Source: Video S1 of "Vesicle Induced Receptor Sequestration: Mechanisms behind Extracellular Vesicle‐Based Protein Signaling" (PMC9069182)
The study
The authors build synthetic lipid vesicles that mimic extracellular vesicles, attach the ectodomain of human Fas ligand (FasL) to their surface through a His-tag and nickel-bearing lipids, and test how cells carrying the Fas receptor respond to FasL presented this way compared with soluble FasL.

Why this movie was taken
It follows a single cell, identified in the caption as a Jurkat T-lymphocyte, incubated with FasL-presenting vesicles. Grey is the transmitted-light image. Green is the fluorescent vesicles (mean diameter about 0.6 µm for the standard preparation). Red is propidium iodide, a dye used to stain dead cells. Single panel, live time-lapse fluorescence microscopy. The printed clock runs from 0 to 810 min over 28 frames, so about 30 min apart if evenly spaced. Scale bar 30 µm. No untreated or soluble-FasL control is shown in this file.

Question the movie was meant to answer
How do the vesicles and the cell interact over time, and do the cell's shape and propidium iodide signal change, and if so when?

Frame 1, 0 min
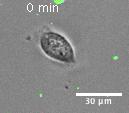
A single Fas-bearing cell is about to meet FasL held on a lipid surface. FasL is naturally a membrane-bound trimer, and in other work clustered or membrane-held FasL triggers Fas far better than most soluble forms; on supported lipid bilayers it gathers more than 20 Fas receptors per cluster and recruits FADD (PMC9221696). Caspase-8 joins this death-inducing complex. It then activates caspase-3, directly or, in Jurkat cells, largely by way of mitochondria (PMC3347551). The executioner caspases dismantle the cytoskeleton and nucleus while the membrane stays sealed. Propidium iodide enters only once that barrier fails, so it should report a late step, after any shrinkage or blebbing.

At the start the cell looks alive and uncommitted. It excludes propidium iodide, its outline is smooth and unblebbed, and its cytoplasm is granular. It is spread and polarised, tapering at one end with thin, faint membrane beyond the body, which implies a working actin cortex and adhesion. At nearly 30 µm long it is strikingly elongated for a Jurkat cell, normally a round suspension cell (average diameter 15 µm in one study, PMC6189968), so I take the identity from the caption.

No labelled vesicle is clearly attached to the cell. The few nearby lie apart from it, and the brightest, several micrometres across, is probably a cluster. Fas signalling from bound vesicles has therefore probably barely begun.

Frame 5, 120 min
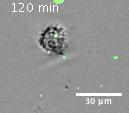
The cell has probably entered the execution phase of apoptosis, after catching vesicle material and while its membrane still holds. Labelled vesicle material reached the tapered pole by 30 min. The cell then drew in mainly its broad end, shortening to about 24 µm by 60 min, while the vesicle-bearing pole edged forward, so it was probably still able to crawl. By 90 min it had rounded to about 17 µm across and shifted back 10–12 µm, probably as adhesions let go. The vesicle and a faint strand beside the pole made nearly the same shift while free vesicles stayed put, so the vesicle is probably attached to the cell.

By 120 min the outline is ragged and knobbly and the contents coarse and contrasty, which fits blebbing and condensation. In other apoptotic cells, caspase cleavage of ROCK1 drives forceful contraction and blebbing (PMC8087448), and that probably operates here. Rounding alone could mean detachment or mitosis, but the ragged surface makes both less likely as the whole explanation. The order suits FasL signalling, but without a control it does not prove it.

Vesicle signal now also overlies the body, whether bound on top or internalised is unclear. No sustained propidium iodide staining has appeared.

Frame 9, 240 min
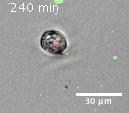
The cell has passed from active blebbing to loss of its membrane barrier, the late step expected after apoptotic execution. Coarse knobs still stud part of its edge at 180 min, so its cortex was probably still contracting. By 210 min the outline is smooth and the first faint propidium iodide appears inside, about three times stronger by 240 min. Blebbing uses ATP and an intact actomyosin cortex, so its end alongside dye entry suggests that both energy supply and membrane were failing.

The dye concentrates to one side of the interior, probably on nuclear DNA, although no nuclear marker confirms this. Blebbing before leakage favours secondary necrosis over primary rupture. Caspase-3-cleaved gasdermin E can open such pores in some cells (PMC5216131), but Jurkat cells lacking it lysed normally after anti-Fas treatment (PMC6288192), so it is probably not essential here. What opens the membrane is unknown. The cell stays about 17 µm across and has not visibly fragmented.

Vesicle material persists beside the former tapered pole, but the signal over the body at 120 min had nearly gone by 150, so it gives no good evidence of lasting uptake.

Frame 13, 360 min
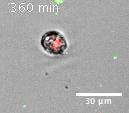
The cell is now a dead, leaky body, and propidium iodide is steadily filling its nucleic acid binding sites. The signal, faint at 240 min, is distinct by 270, rises by more than half by 330, and becomes brighter and wider again by 360. A sudden large rupture would usually let the dye saturate within minutes, so this rise over two hours suggests limited pores or gradual exposure of DNA, although focus drift could contribute.

Dye stays mostly in one irregular, off-centre mass while the rest of the cytoplasm remains dim, which strengthens the case for nuclear DNA. Separate nuclear fragments cannot be resolved.

The outline stays near 17 µm, without blebs, ballooning or break-up. Loss of ATP would account for the absence of contractile blebbing, and limited leakage may keep osmotic pressure from building up. With no phagocyte in view to clear it, the corpse persists. Vesicle label beside the former tapered pole was still detectable at 270 min but not from 330, leaving only a pale point. Small vesicles well away from the cell also lose their visible label, so this need not mean uptake or release, and further Fas signalling would no longer matter.

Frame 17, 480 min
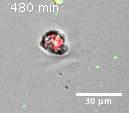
The dead cell is still changing physically: its weakened envelope is giving way locally while more nucleic acid becomes accessible to propidium iodide. The main stained mass, probably nuclear DNA, brightens from 420 min. By 450–480 min weaker staining also lies in patches along the opposite side and rim. These could be nuclear fragments, leaked DNA or cytoplasmic RNA, which propidium iodide also binds.

Next to the former tapered pole, a pale, nearly dye-free bulge appears by about 420 min and reaches roughly 5 µm by 480. Unlike the early coarse knobs, it grows slowly over about an hour and does not retract. It is probably a passive, fluid-filled bleb, where membrane has peeled from a degraded cortex and residual osmotic pressure pushes it out. Such a bleb needs no ATP-driven contraction, so it can form long after the membrane has begun to leak.

No vesicle label can be made out beside this bulge. Another vesicle present from 390 min stays clear of the cell.

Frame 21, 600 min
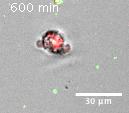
The dead cell's envelope is now failing at two sites, and its contents are seeping into the bulges. The bulge beside the former tapered pole becomes rounder and more distinct. On the opposite side, a slight corner at 480 min grows into a second bleb, clearly separate by 540 and about 4 µm across by 570–600. Both enlarge over tens of minutes and neither retracts, supporting passive inflation where the membrane has come away from a degraded cortex. The main body does not swell overall, so osmotic pressure is probably small or vented by leaks.

The first bulge, nearly dye-free earlier, carries weak propidium iodide from about 510 min, and the second is faintly stained by 600. RNA or small DNA fragments probably diffuse in from the cytoplasm, while most stained material stays in the body, where it spreads into a broader, patchier mass. This suggests nuclear material is loosening or becoming more accessible. Neither bleb has visibly detached.

A vesicle or cluster that appears by 570 min stays well away from the corpse.

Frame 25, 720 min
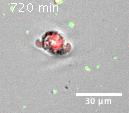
The corpse has nearly stopped changing shape, but propidium iodide is still reaching more of its contents. Its two passive blebs are slowly taking up material rather than inflating much further. The larger bleb stretches from a round knob into a curved lobe by 630 min and is about 7 µm long by 720, with a grainier interior. The smaller one elongates only slightly. Staining rises modestly in the larger bleb but about threefold in the smaller between 600 and 720 min, so RNA or DNA fragments are probably still seeping in through open necks. Neither bleb retracts, bursts or pinches off.

The main nucleic acid mass stays off-centre, while the stained area of the whole corpse grows by about a third. This fits continued loosening or leakage of nuclear contents. Whether the mass itself still brightens cannot be judged, because its brightest parts are already at the display limit. The body keeps its size, as expected if leaks prevent osmotic pressure building up.

Vesicles or clusters keep arriving, probably by settling and drift: one group stays from 630 min, and another appears several micrometres from the corpse at 720. None visibly attaches, and the cell's fate was settled hours ago.

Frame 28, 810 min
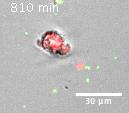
The corpse is still coming apart inside. Nucleic acid is now moving into, or becoming accessible within, the larger bleb: propidium iodide there is weak at 750 min, clearer by 780 and strong next to the body by 810, about double its 750 min level. Because the bleb barely enlarges while its stain rises, its contents are probably changing more than its volume, perhaps as loosened chromatin or RNA passes through a wide neck. Stain also fills more of the body, as expected if nuclear compartments are breaking down.

The smaller bleb instead shrinks and dims slightly, perhaps by leaking or draining back, though a focus shift could contribute.

A propidium iodide-positive patch appears about 10 µm away only at 810 min. It could be drifting debris; no release from this cell is visible. The vesicle close by at 720 has gone by 750, so it did not bind stably.

Overall, vesicle contact, rounding, blebbing and then dye entry fit Fas-driven apoptosis ending in secondary necrosis, but one cell without a control cannot establish cause.

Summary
Membrane-held FasL can cluster Fas, and in other work this activates caspase-8 and then the executioner caspases. This cell begins elongated, smooth and propidium iodide-negative. Vesicle material reaches its tapered pole by 30 min. The cell shortens by 60 min, mainly by drawing in its broad end, and by 90 min is round, about 17 µm across and displaced 10–12 µm, with the vesicle moving alongside. From 120 to 180 min its edge is knobbly, which fits actomyosin-driven blebbing behind a sealed membrane. By 210 min the outline is smooth and propidium iodide first appears faintly, so the barrier has failed, probably as ATP ran out.

Staining then rises to the end, first in an off-centre mass, probably nuclear DNA, and later more widely. Two slow blebs form, one by about 420 min and the other between 480 and 540 min. They fit passive inflation over a degraded cortex. The larger stains strongly by 810 min, while the smaller gains stain until 720 and then dims and shrinks slightly. The corpse neither disintegrates nor is cleared. The sequence fits apoptosis followed by secondary necrosis, but no caspase or Fas reporter confirms it.

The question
Partly answered. The timing of shape change and dye entry is clear: the cell shortens by 60 min, is round by 90, has a ragged edge at 120–180, and admits dye from 210 min, distinctly by 270. Rounding therefore precedes membrane failure by about two hours, at 30 min resolution.

The vesicle interaction is less clear. Material sits at the tapered pole from 30 min and travels with the cell between 60 and 90, which favours attachment over chance overlap. Its label is detectable there until about 270–300 min and not from 330. Signal over the body at 120 is nearly gone by 150, so uptake is not shown. Contact precedes rounding, but one cell without an untreated or soluble-FasL control cannot show that FasL caused death.

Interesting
1. The corpse forms slow, non-retracting blebs more than three hours after dye entry, and the larger gains propidium iodide with little growth (480, 600 and 810 min). Nucleic acid may seep through an open neck. I am confident of the blebs, moderately of passive filling. Confocal imaging with DNA, RNA and membrane markers, plus osmotic support, would test it.

2. The cell is nearly 30 µm long and apparently adherent, unlike a typical Jurkat cell, although its rounded size of 17 µm is close to the 15 µm average in one study (PMC6189968). It could be an activated or migrating cell, or another cell type. The shape is clear, its meaning uncertain. CD3 staining and profiling of the culture would settle identity; untreated cells would show whether the shape is normal.

3. Between 60 and 90 min the cell, the vesicle at its pole and a faint strand beside it shift together by roughly 10–12 µm, while free vesicles and debris stay still. The cell may have lost its grip as it began to round, carrying a bound vesicle. I am confident of the joint movement, moderately of attachment, and unsure whether Fas holds the vesicle. Faster imaging, vesicles without FasL and Fas-blocked cells would test it.

